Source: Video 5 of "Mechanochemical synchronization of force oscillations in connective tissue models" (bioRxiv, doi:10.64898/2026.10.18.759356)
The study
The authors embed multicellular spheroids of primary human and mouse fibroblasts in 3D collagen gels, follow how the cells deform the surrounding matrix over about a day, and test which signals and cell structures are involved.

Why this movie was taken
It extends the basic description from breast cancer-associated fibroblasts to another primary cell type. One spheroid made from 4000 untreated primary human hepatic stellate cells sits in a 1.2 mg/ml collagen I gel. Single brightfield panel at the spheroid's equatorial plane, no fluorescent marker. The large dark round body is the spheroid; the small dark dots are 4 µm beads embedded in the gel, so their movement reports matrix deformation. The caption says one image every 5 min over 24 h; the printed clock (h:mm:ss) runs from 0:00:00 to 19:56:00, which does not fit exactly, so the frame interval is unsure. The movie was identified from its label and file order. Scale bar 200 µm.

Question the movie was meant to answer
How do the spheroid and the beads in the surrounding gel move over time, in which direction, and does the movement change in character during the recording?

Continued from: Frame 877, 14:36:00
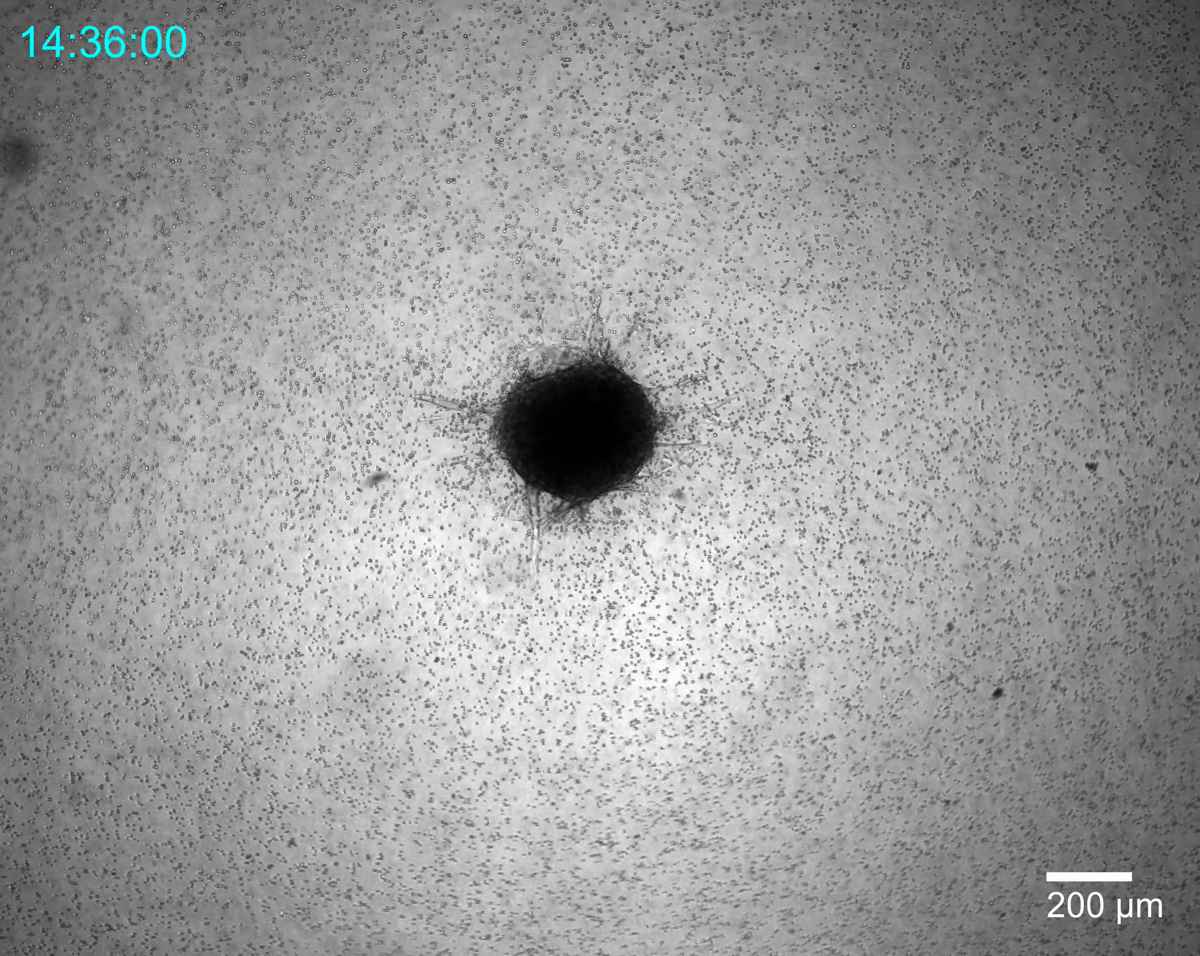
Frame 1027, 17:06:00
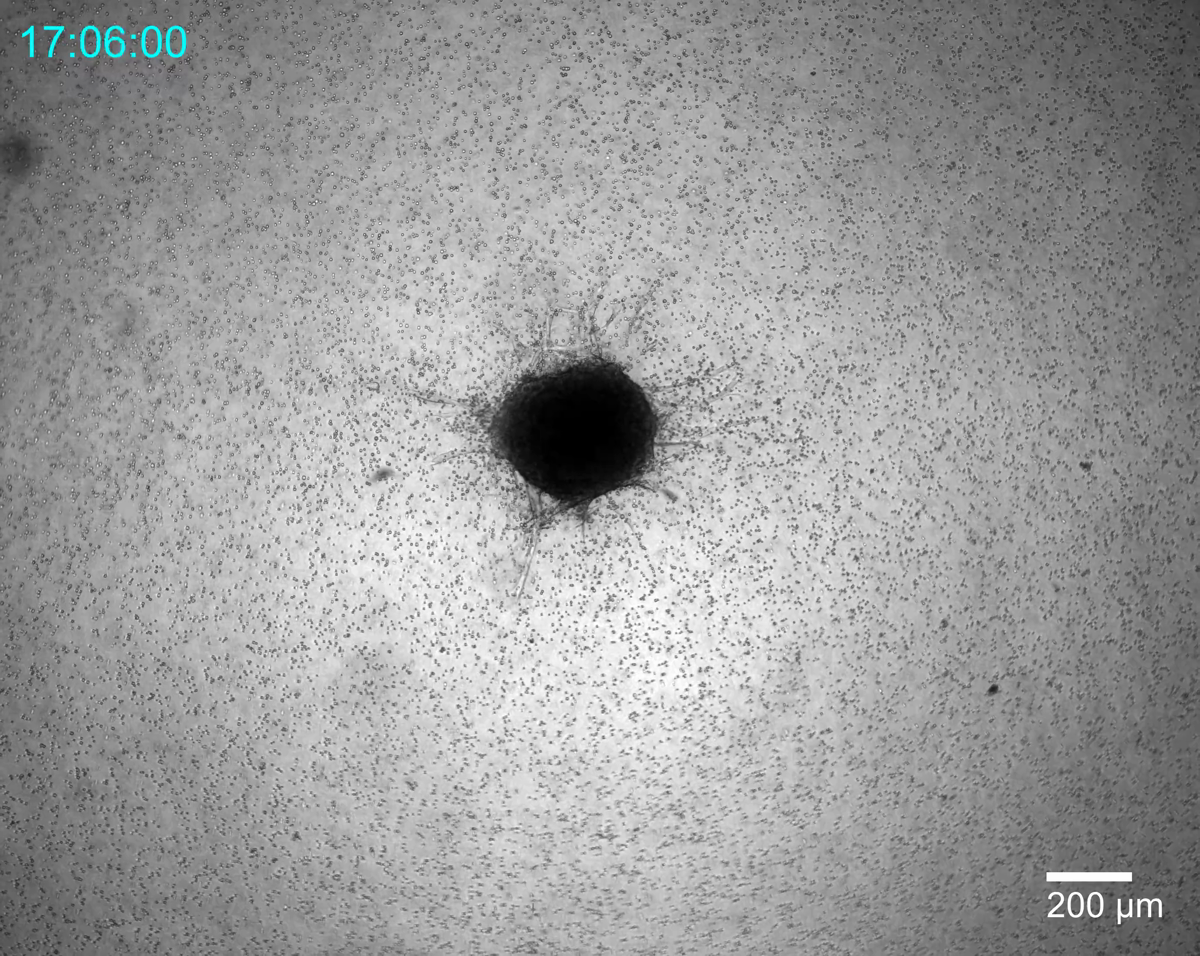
The stellate cells complete this release, recover and pulse twice more while sending longer processes into the gel. The outward motion peaks at 14:40, about 8 µm in all, and is regained by about 14:56. Further releases of about 6 µm follow at 15:44 to 15:50 and 16:52 to 16:58, each on all sides at once and each mostly recovered within about 15 clock minutes; a much fainter outward flicker appears near 16:22. Spacing is now roughly 70 clock minutes. Net movement is still inward, by about 13 to 14 µm for debris on each side, so adhesions and the tension-bearing matrix survive repeated unloading. The dense body widens briefly with each pulse but is otherwise nearly unchanged.

The leading process on the flank that sprouted first reaches about 270 to 280 µm by 16:40, up from roughly 190 µm; its far end then becomes faint. Processes on the opposite flank lengthen too, those at the top branch and curve, and the long lower one tilts as its base forms a web. These probably contain elongated cells following one another along taut collagen. The blurred object near the lower edge becomes elongated and joins the spheroid between about 15:52 and 16:40, so it now looks more like an attached cell end than a detached cell, though captured debris remains possible.

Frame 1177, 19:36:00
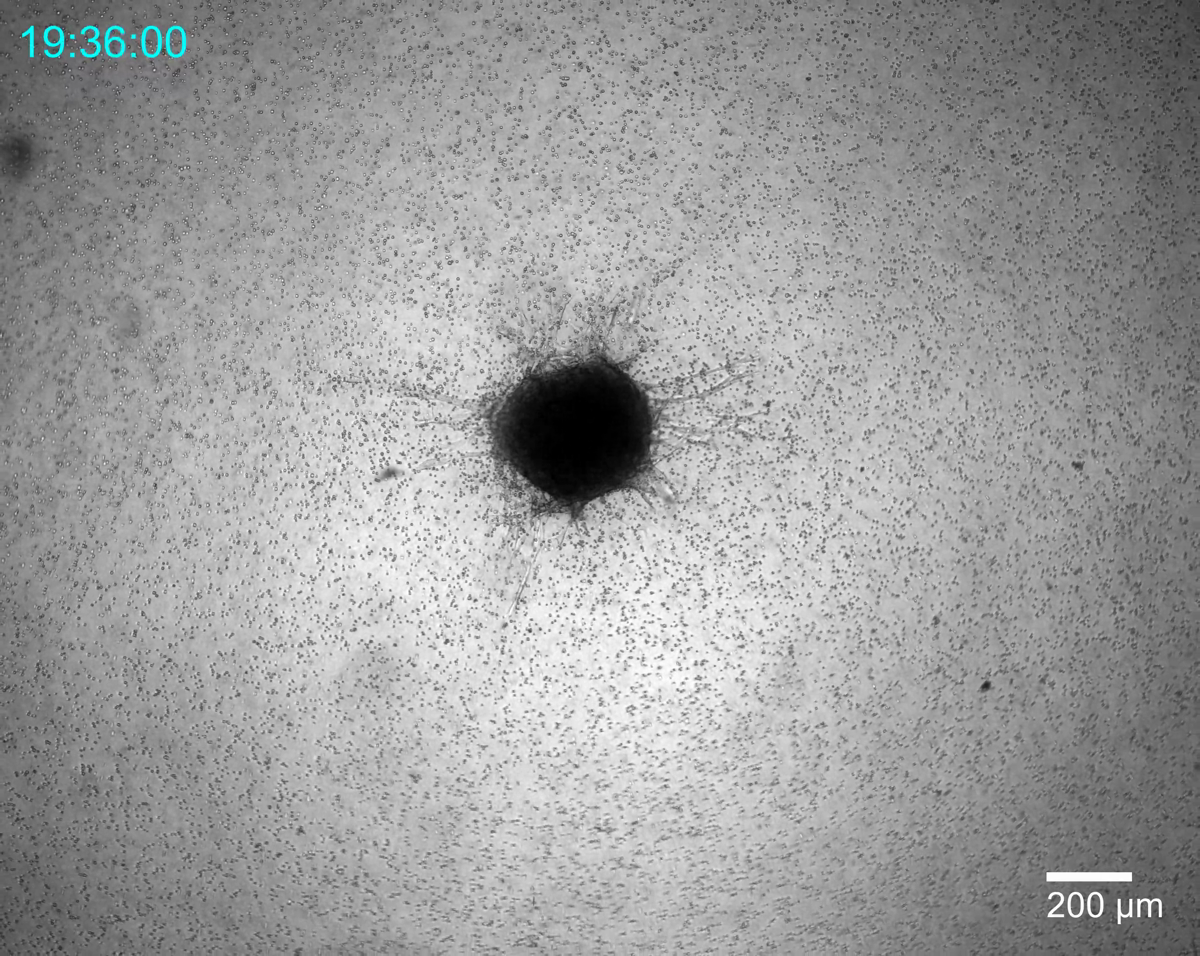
The stellate cells release and regain the collagen once more as their invasion extends farther than at any earlier time. At 18:18 to 18:24 the matrix springs outward by about 6 µm near the spheroid and 5 µm far away, then returns by about 18:38; a far smaller outward step occurs near 19:02. Around these, contraction is slow and steady, a little weaker than earlier at about 7.5 µm per clock hour, and debris on opposite sides ends 16 to 19 µm closer. The dense body narrows by about 12 µm but lengthens by a similar amount in the other direction, so it becomes rounder rather than compacted.

The leading track on the flank that sprouted first now reaches about 350 to 400 µm. On the opposite flank, the upper process grows from about 220 to 280 µm and its neighbours multiply. These advance outward while the gel moves inward, which suggests cells crawling along fibrils their collective has tensed.

Below, the long process advances by roughly 50 µm as its basal web thins, and it comes to look like separate slender segments in line, perhaps one cell withdrawing its rear with another following; detachment remains unproven. The curved process nearby thickens at its base, strengthening the view that its rounded end is an attached cell.

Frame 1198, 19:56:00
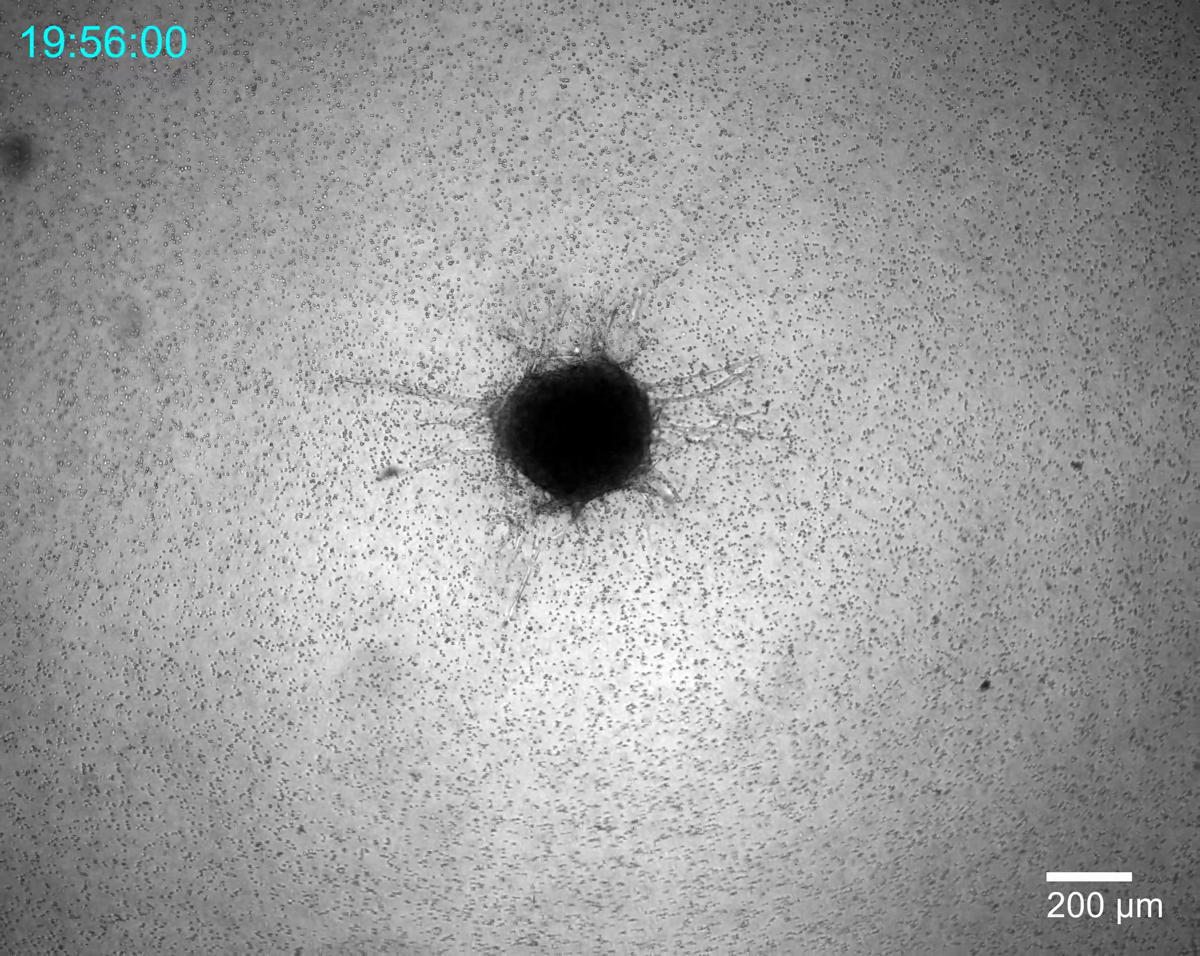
The stellate cells end the recording still under tension, with no further release in these 20 clock minutes. Debris on either side shifts inward by about 2 µm, as do the beads all round, and the dense body keeps its size.

The invading front stays active but advances only slightly: the upper process on the lagging flank reaches perhaps 5 to 10 µm farther, and an oblique track above becomes clearer, though focus may contribute. A small bright round body appears at the top rim by 19:40 and persists; it may be a bleb or a rounded cell.

Overall, this collective pulls collagen inward from the first minutes while its cells later invade outward. From about 3:20 on, eleven clear outward jumps interrupt the pull, spaced about 60 to 150 clock minutes apart and growing from about 2 µm to 6 to 9 µm near the cells. In each, the gel springs out within 4 to 10 minutes and returns more slowly. Recovery after every jump suggests transient, spheroid-wide loss of tension with adhesions intact, but brief active pushing remains possible. Clear cell detachment was never shown.

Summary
About 4000 human hepatic stellate cells act as one contractile body in soft collagen. Other work shows that stellate cells contract collagen gels in a Rho-kinase-dependent way [PMC9888688]; integrin grip and actomyosin are not labelled here. The cells draw matrix inward from all sides from the first minutes, at about 20 µm per clock hour near the spheroid, settling to about 10 and ending near 7. Two debris pieces flanking the spheroid, initially about 1.9 mm apart, end about 0.23 mm closer, yet the dense body stays near 340–370 µm wide.

From about 3:20 the pull is punctuated by eleven releases, peaking near 3:26, 4:26, 5:52, 7:02, 8:58, 11:30, 12:58, 14:40, 15:50, 16:58 and 18:24. In each, matrix on all sides springs outward within 4 to 10 clock minutes, by about 2 µm at first and later 6 to 9 µm near the cells. It then returns in about 10 to 30 minutes, fastest at the start.

Surface cells roughen the rim by about 4:08, send distinct processes outward by 6:42 and sprout on most sides by 9:12–11:24. The longest track reaches about 350–400 µm by 19:36. Transient loss of tension is the likeliest explanation of the jumps, not a demonstrated one. No cell clearly detaches.

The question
The movie answers most of it. The net direction is inward on every side, already after early drift is subtracted between 0:00 and 0:16, and at 4:08, 11:24, 14:32 and 19:56. The spheroid also moves tens of micrometres, mostly through shared drift, without shrinking appreciably. The movement does change in character: smooth contraction for about three hours, then contraction with repeated collective pulses. Intervals range from about 60 to 150 clock minutes, averaging 90, so the pulses recur without a strict period. Similar whole-spheroid twitches are known from breast cancer mesenchymal cells [PMC7192581], and the paper's own cancer-associated fibroblast movie shows them more often. Whether cells relax or push remains unresolved, and this is one spheroid. The caption and the printed clock disagree about the frame interval, so speeds and durations follow the clock and are provisional.

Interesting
1. The matrix recoils on all sides within one image of each other, then contraction returns. Cells across the spheroid may share a signal that drops tension, or one local release may spread mechanically. No brief extra pull is resolved just before a release. I am confident that the pulses are real, because beads and debris agree and the effect is strongest near the cells, and unsure of the cause. In the paper's gel comparison, the same measurement finds such jumps in collagen but not in GelMA or Matrigel, which makes a general instrument disturbance unlikely. Test with faster bead imaging plus calcium, RhoA or myosin reporters, and myosin inhibition.

2. Force reaches farther as contraction proceeds. In the first half hour, matrix beyond about 800 µm moves less than half as far as matrix near the spheroid; by the end it moves nearly as far. In other work, simulated deformation around contracting spheroids flattens in this way as collagen strain-stiffens [PMC7192581]. The same tension may also explain why releases grow after 3:20. Confidence is moderate; gel anchorage could contribute. Map drift-corrected 3D displacement against distance in gels that do and do not stiffen.

3. The flank that sprouts first leads for hours, and the body slides slightly toward it. Early protrusions may align collagen for followers and unbalance traction. Confidence is low, because drift and pre-existing fibre orientation could explain it. Combine labelled nuclei with collagen reflection imaging, and ablate leading processes.

